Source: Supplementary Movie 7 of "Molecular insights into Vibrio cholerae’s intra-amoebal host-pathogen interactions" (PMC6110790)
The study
The authors infect the aquatic amoeba Acanthamoeba castellanii with wild-type and mutant Vibrio cholerae, which can colonise the amoeba's contractile vacuole (its osmoregulatory organelle), and test which bacterial genes matter for the interaction.

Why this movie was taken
It is part of the tests on flagellum-based motility. Amoebae were infected with a 1:1 mix of wild-type bacteria (dsRed, red) and ΔflaA bacteria (GFP, green), which lack the major flagellin, have no flagellum and are non-motile. An amoeba containing both strains was followed by time-lapse confocal microscopy from 15 h after first contact for more than six hours; this is a short section at slower playback, with the amoeba at the cyst stage. Panels: red channel (top left), green channel (top right), transmitted light (bottom left), merge (bottom right). The printed clock runs from 0 to 0.1669 h (about 10 min) and does not give time since infection; frames are about 30 s apart if evenly spaced. Scale bar 10 µm.

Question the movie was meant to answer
Where are the red and green bacteria in and around the co-infected amoeba over this period, and do the two strains behave differently?

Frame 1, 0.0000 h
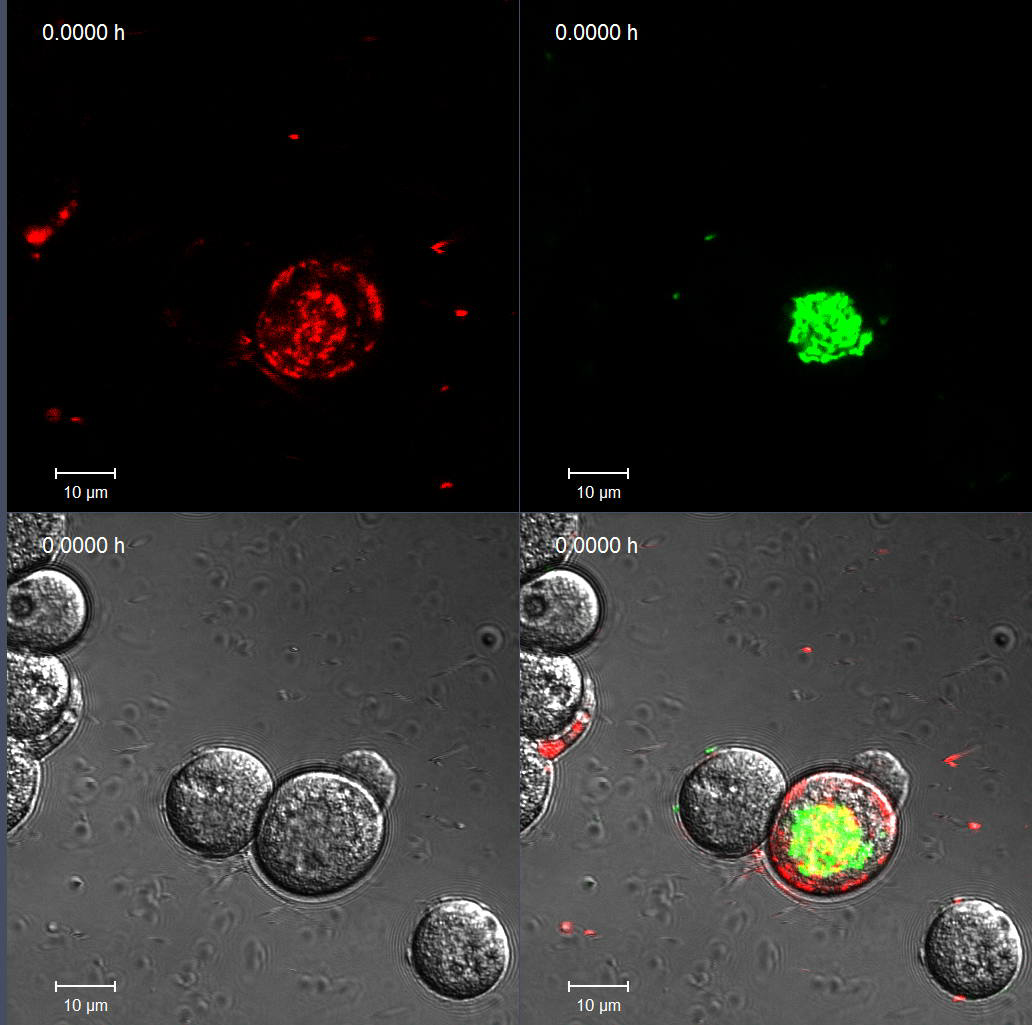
The amoeba being filmed is *Acanthamoeba castellanii*, whose contractile vacuole normally collects excess water and expels it through the plasma membrane. *Vibrio cholerae* can occupy and multiply in this organelle. Under stress the amoeba rounds up and encysts behind a cellulose-containing wall, which could trap its bacteria. The wild type (dsRed) swims with a single polar flagellum, while ΔflaA (GFP) cannot, so their distributions in one host test what motility adds once the bacteria are inside.

The host is now round and smooth-edged with no feeding protrusions, consistent with the stated cyst stage. The ΔflaA bacteria are packed into one ragged mass about 14 by 12 µm. An earlier section of the same recording (Supplementary Movie 6) shows a round vacuole about 10 µm wide, filled with both strains, rupturing roughly 2.5 h before this moment and releasing mainly wild type, so the mass is probably what remained of that vacuole's contents. Wild-type cells are mixed into it: a lone ΔflaA cell outside gives no dsRed signal, and dsRed in the mass is strongest where GFP is weaker, so bleed-through is a poor explanation. Only the wild type also forms a broken ring just inside the host's edge, where ΔflaA is nearly absent. This is probably the outer cytoplasm, although a gap beneath the cyst wall is not excluded.

Outside, scattered wild-type cells include streaked or chevron shapes, as expected of cells that move during the scan, by swimming or by drift, while two ΔflaA cells sit against a neighbouring amoeba. One frame cannot show whether the ring bacteria are moving.

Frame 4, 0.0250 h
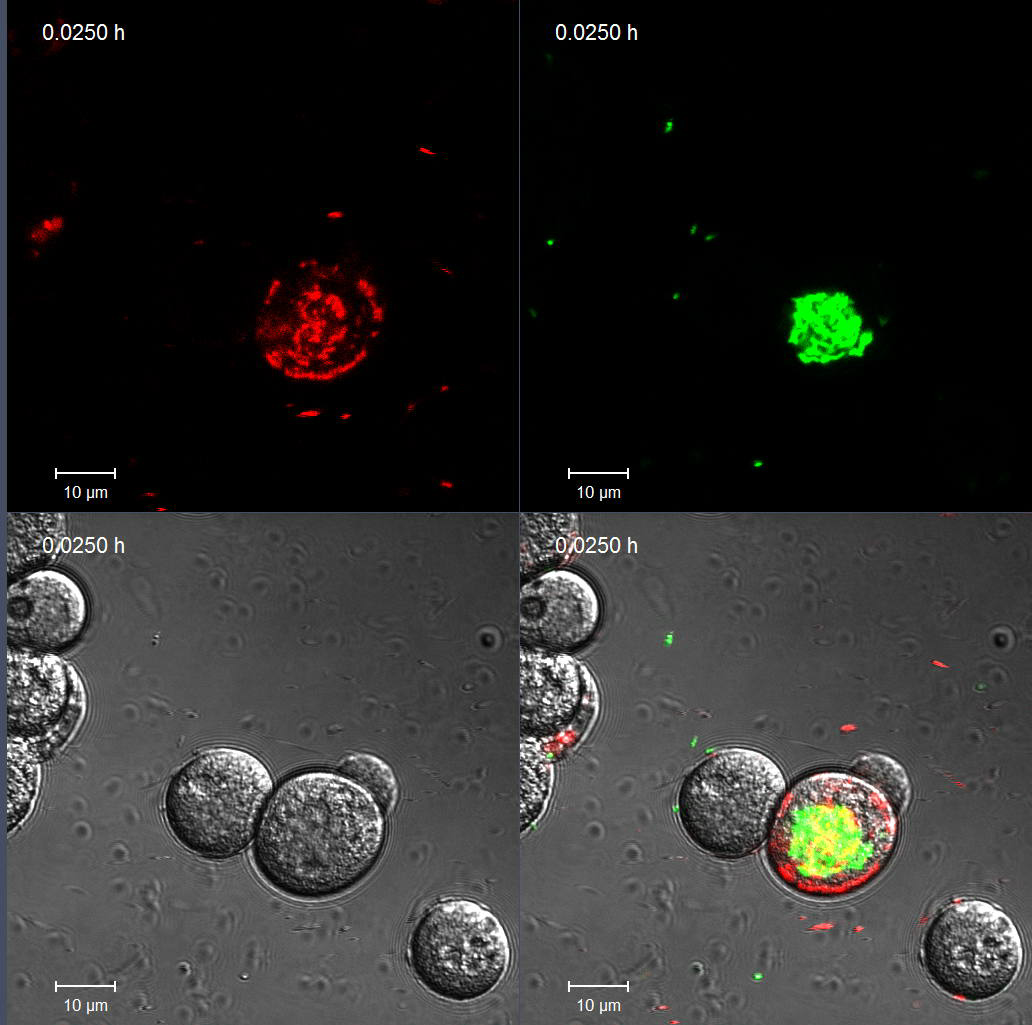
The wild-type bacteria at the host's edge are moving within their space while the ΔflaA mass stays put. Over 90 seconds the ring is rearranged from frame to frame: the dense arc beside the small neighbouring amoeba thins and breaks up, and a nearly continuous arc builds along the opposite, lower edge. The ΔflaA mass keeps its outline and orientation, so rotation of the whole host cannot explain this. Flagellar swimming within a confined peripheral space is the likely cause, although frames 30 seconds apart cannot follow single bacteria or exclude flow in that space.

The wild-type signal inside the central mass also keeps its pattern, so having a flagellum does not ensure movement there. Those cells are probably jammed among the ΔflaA bacteria or held in a shared matrix.

Outside, most wild-type cells change position, while a few stay fixed, probably attached. Several compact ΔflaA cells newly appear in the medium with no matching dsRed signal, presumably carried by drift or settling, while the two on the neighbouring amoeba remain in place.

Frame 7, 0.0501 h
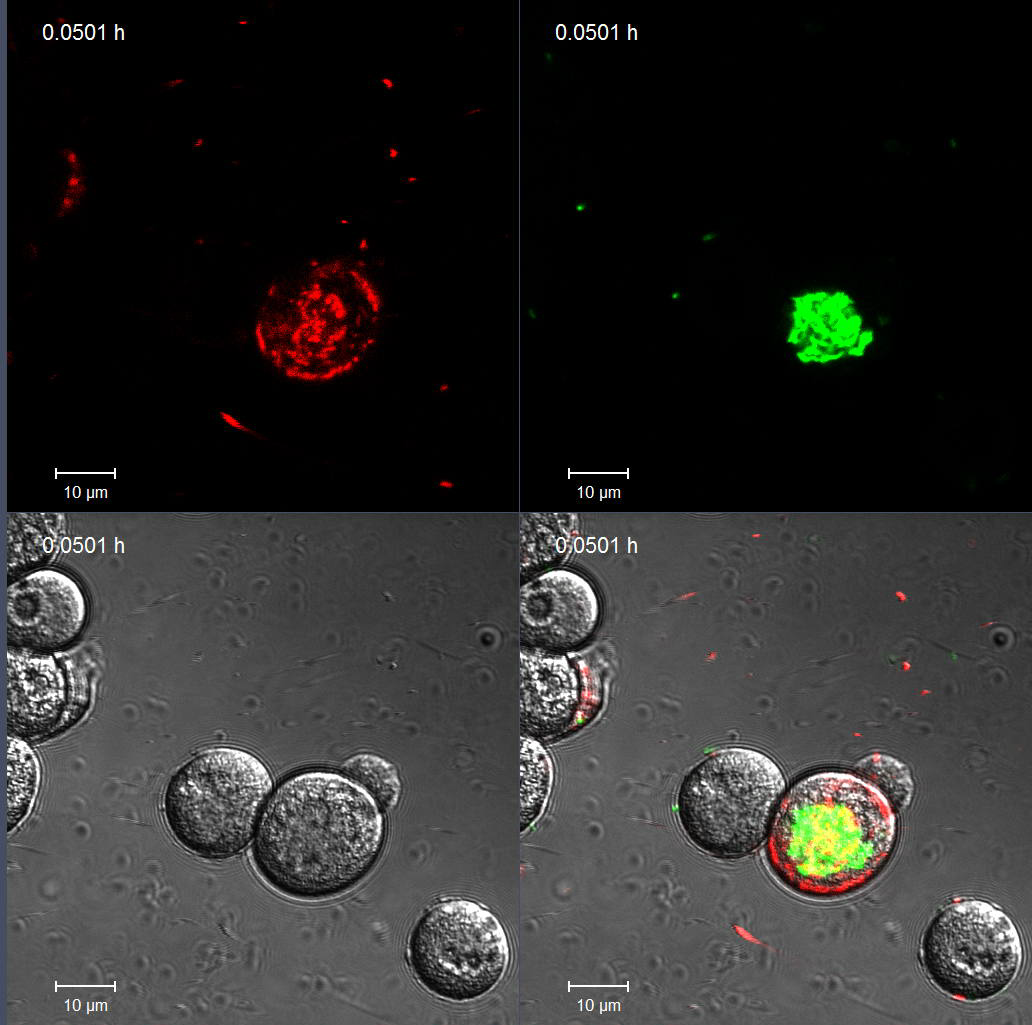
The wild-type bacteria keep redistributing around the whole edge of the host without leaving their confined space. Over these 90 seconds the dense lower arc becomes patchier, the ring briefly fills in across its upper side, then it breaks again into separate arcs. No gap or crowded region travels steadily around the rim, so independent swimming with changing directions fits better than a one-way flow, though local currents remain possible. The ΔflaA mass and the wild-type pattern inside it stay fixed, and neither visibly spreads into the ring.

A nearby amoeba offers a useful contrast. Its crescent-shaped lobe shifts along the adjoining rounded cell, and a compact ΔflaA signal advances about 8 µm in steady steps with it, near a wild-type cluster. The host is probably carrying both, showing that ΔflaA cells can be displaced without swimming. Whether they lie inside the lobe or on its surface is unclear.

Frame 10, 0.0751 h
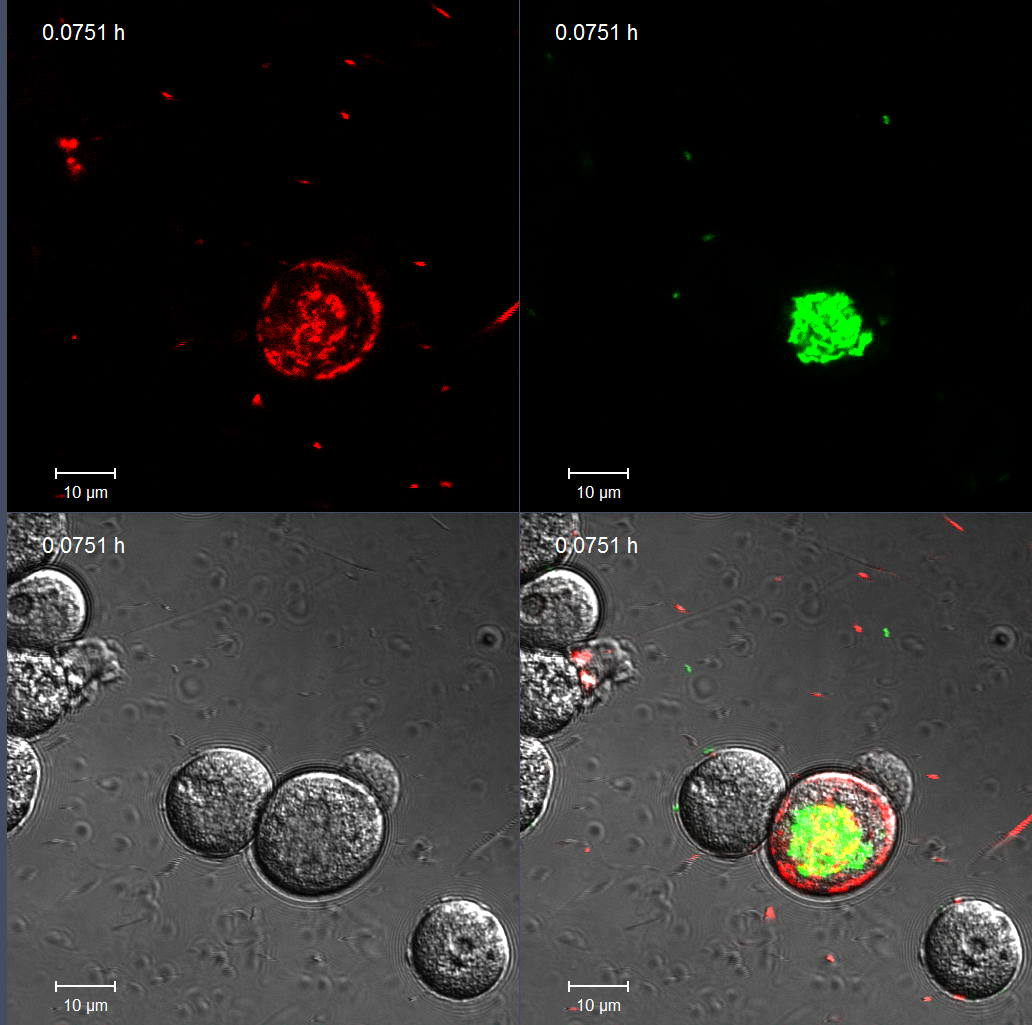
The wild-type bacteria keep moving around the host's edge. Their ring breaks into fragments, then refills within 90 seconds into a nearly continuous arc beside the small neighbouring amoeba and along the lower edge, leaving the opposite side patchy. Several also lie a few micrometres inside the lower rim, hinting that their space is deeper than a thin gap under the wall, or that the section grazes a curved layer. The ΔflaA mass and its embedded wild-type signal do not change. Confinement seems to allow swimming at the periphery but not in the packed centre.

The lobe on the nearby amoeba now reaches outward with irregular protrusions, so its cytoplasm is still active, unlike the rounded host. Its elongated wild-type cluster condenses into a few bright clumps, probably bacteria in vacuoles gathered as the cytoplasm reshapes, though surface bacteria are possible. The ΔflaA spot that had travelled with it drops out of the section early, so whether that amoeba kept it is unknown.

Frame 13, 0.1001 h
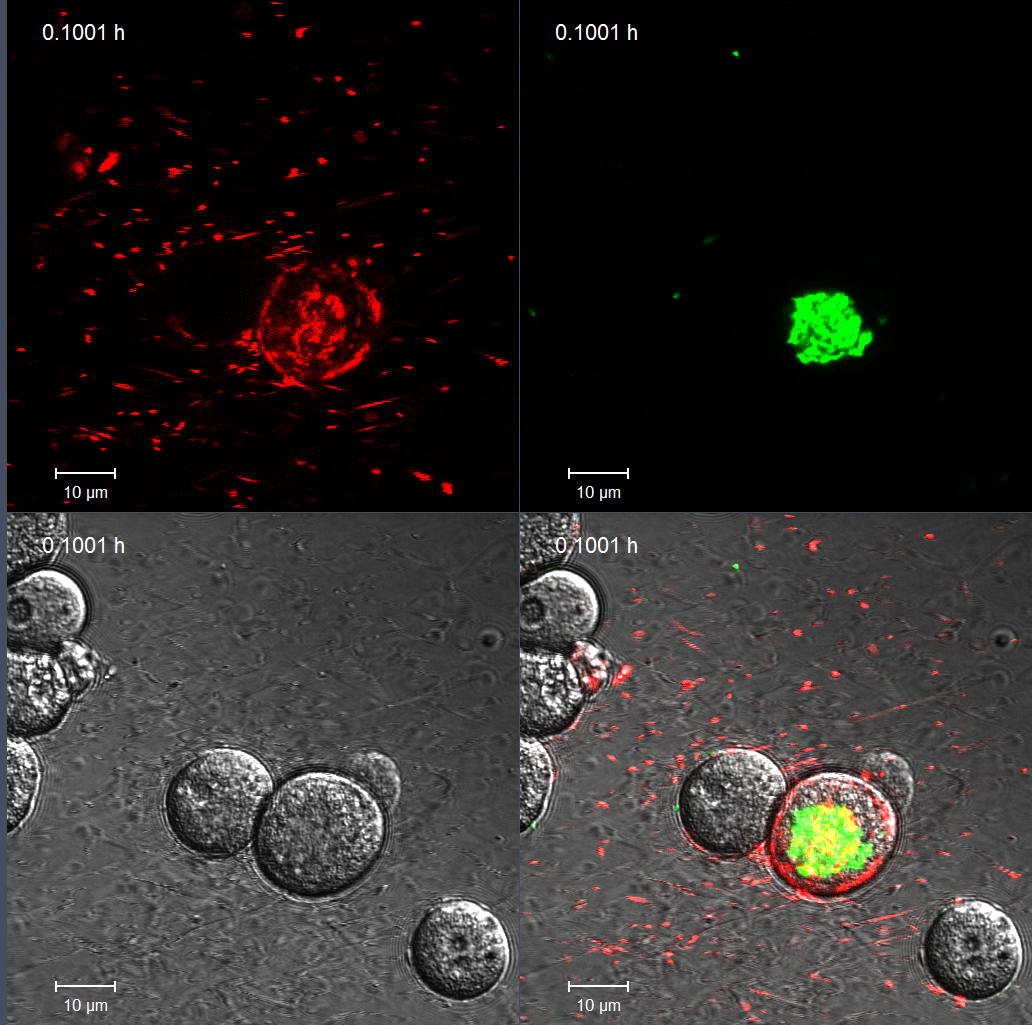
Wild-type bacteria suddenly flood the medium around the amoebae, going from about 25 free cells in the section to about 150 in 90 seconds. The rise is too fast for growth. It builds steadily from frame to frame, and transmitted light also shows many more rods, so brighter dsRed alone cannot explain it. Free ΔflaA cells remain few, as expected if the newcomers arrive by swimming, although the source could simply have been wild type.

The first newcomers are spread fairly evenly through the medium, but within a minute the swimmers are several times denser within 5 µm of the host and its larger neighbour than farther out, first below the host and then above the neighbour. Attraction to something leaking from an amoeba, trapping of swimmers along cell surfaces, or release from a cyst that has opened could each give this. The filmed host has not visibly emptied: its outline, ring and central mass persist. A cluster forms in the crevice between the host and its larger neighbour just as the adjoining part of the ring is briefly thin, so a local leak there is possible, though swimmers collecting in the crevice would look the same. That neighbour's interior stays almost empty of bacteria, so crowding has not led to visible entry.

Inside the host, the peripheral wild type keeps rearranging while the ΔflaA mass stays fixed.

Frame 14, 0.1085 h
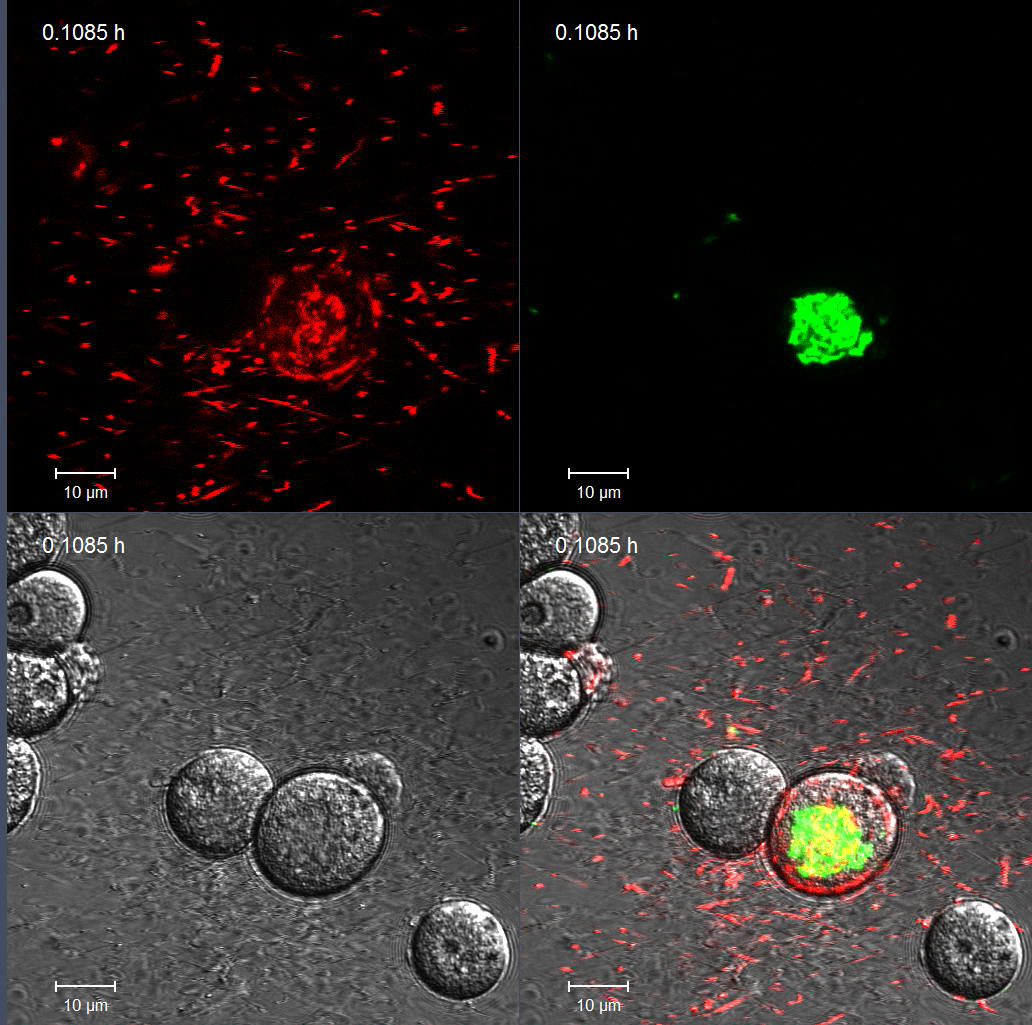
The surge of wild-type bacteria outside persists and probably thickens further, especially below the paired amoebae and beside the small neighbour. Almost every free cell has changed place within 30 seconds, and many are smeared or jagged, as expected if they swim while being scanned. The cluster in the crevice has loosened and spread below the larger neighbour, which fits transient gathering by swimmers better than a lasting leak from the host. One wild-type clump now rests against that neighbour's far edge, but its interior remains dark, so contact still has not produced visible entry.

Inside the host, the peripheral wild type thins on the side facing this neighbour but keeps a strong lower arc, within the range of earlier reshuffling. The ΔflaA mass is unchanged. Outside, the few ΔflaA cells mostly hold position; one newly seen above the larger neighbour probably drifted into the section.

The active amoeba's lobe has drawn in its pointed tip, and the bright wild-type clump there is gone, either released, carried out of focus or pulled inward.

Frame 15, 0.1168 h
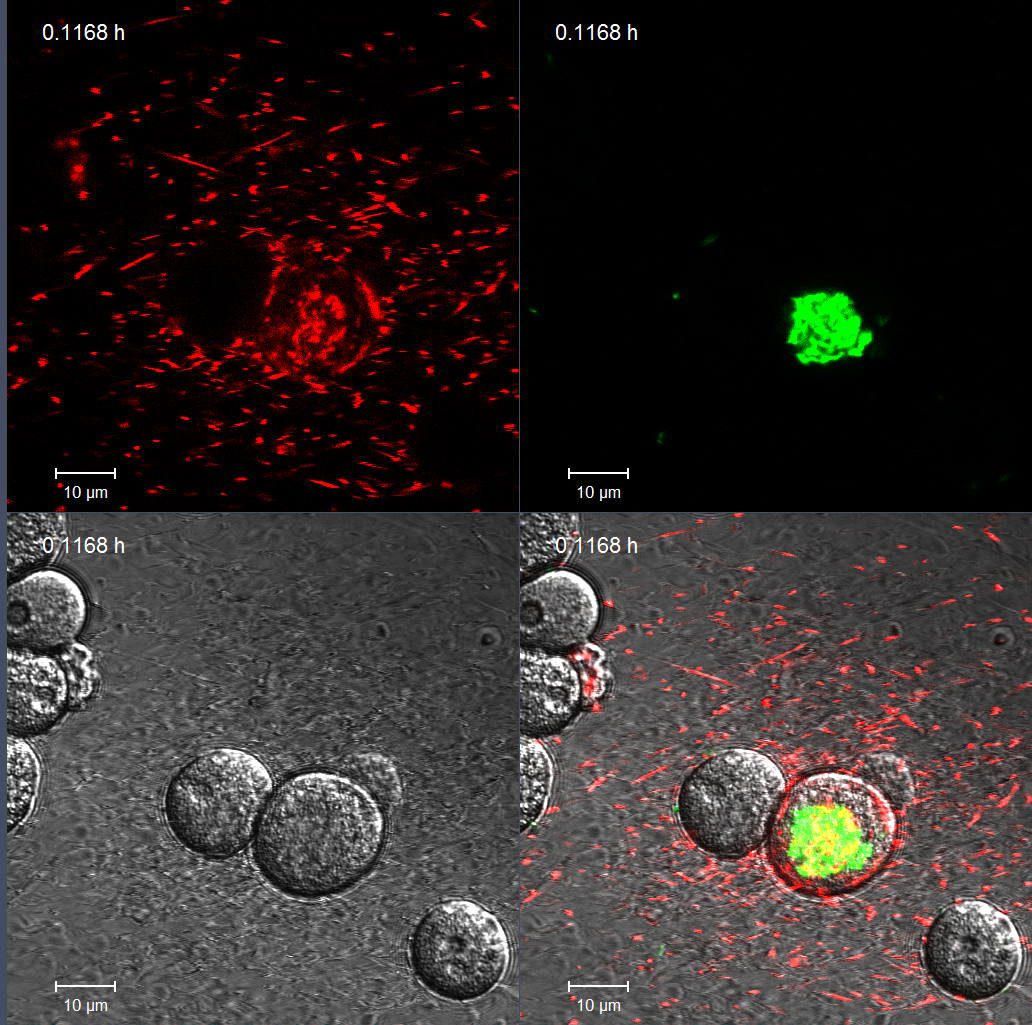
The wild-type surge is still building in the medium, now with more cells above and beside the host as well as below it. Some leave straight streaks about 9 µm long, several times a *Vibrio* body length, as expected of cells swimming while the scan passes. The wild-type clump against the larger neighbour's far edge is gone after 30 seconds, so that contact was brief. This neighbour and the separate round amoeba remain dark gaps in the swarm, so swimming and crowding still have not produced visible entry.

Inside the host, the strong lower arc breaks into patches while wild-type signal strengthens beside both touching neighbours, consistent with continued movement within the peripheral space. The ΔflaA mass and its embedded wild-type pattern stay put.

Outside, the ΔflaA cell that had just appeared above the larger neighbour vanishes and another appears far below, probably by drifting through the section. The active amoeba's lobe ruffles again, its wild-type signal gathered into a reshaped clump.

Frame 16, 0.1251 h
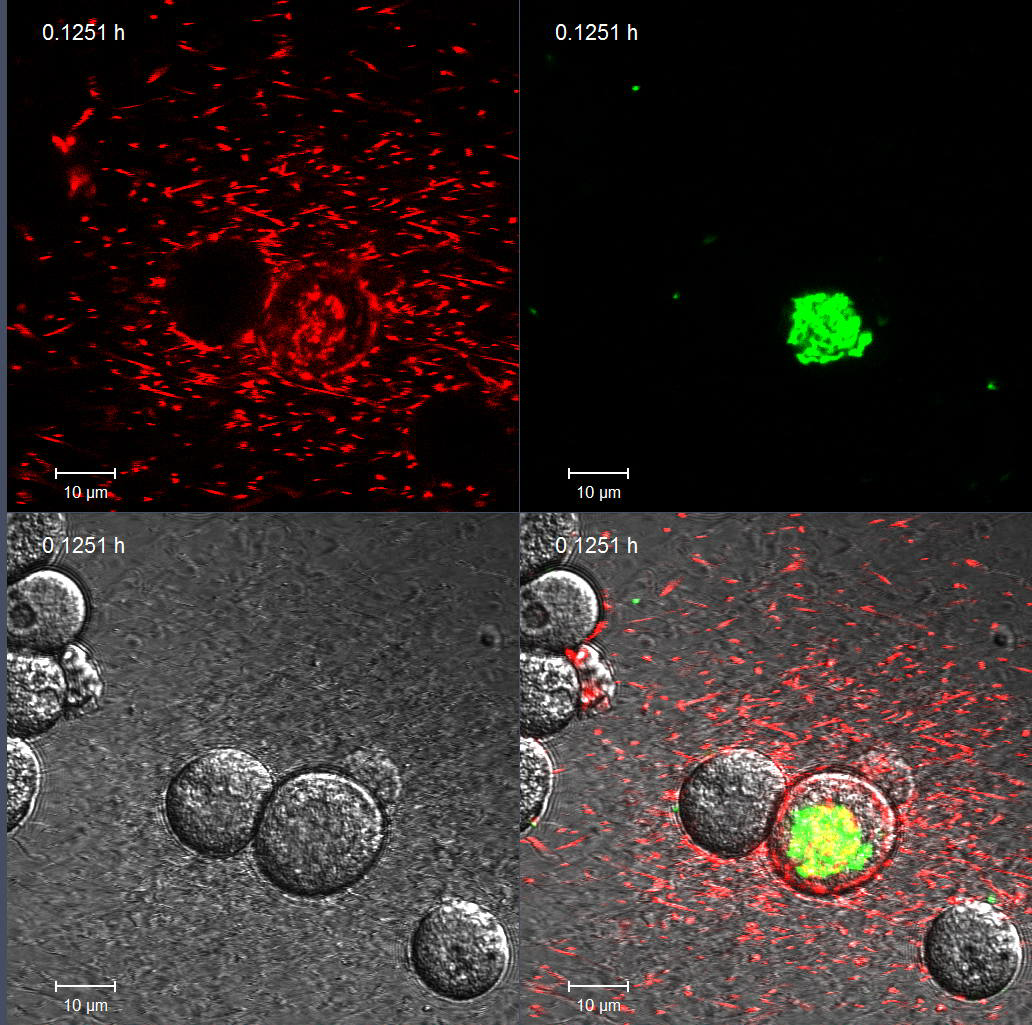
The wild-type swarm is thickening most around the rounded amoebae rather than evenly through the medium. Swimmers crowd above, beside and below the pair, outline the larger neighbour, and are about as dense around the separate round amoeba, while the far upper and lower-left medium stays sparser. Chemotaxis toward leaking material could cause this, but so could swimmers slowing and collecting along cell surfaces, or a source on this side of the field. The small neighbour's edge looks grainy and wild-type signal lies over it, most simply because swimmers pass above and below it; the medium has become equally grainy throughout, so this does not show the cell breaking down. The larger neighbour's interior remains dark.

Inside the host, the peripheral wild type thins beside the small neighbour but stays along the larger one, while the ΔflaA mass is unchanged. Free ΔflaA cells remain few and take no part in the gathering; two newly seen ones probably drifted into the section.

At the active amoeba, the lobe has spread out again, and wild-type cells now cluster at its base and along the adjoining rounded cell.

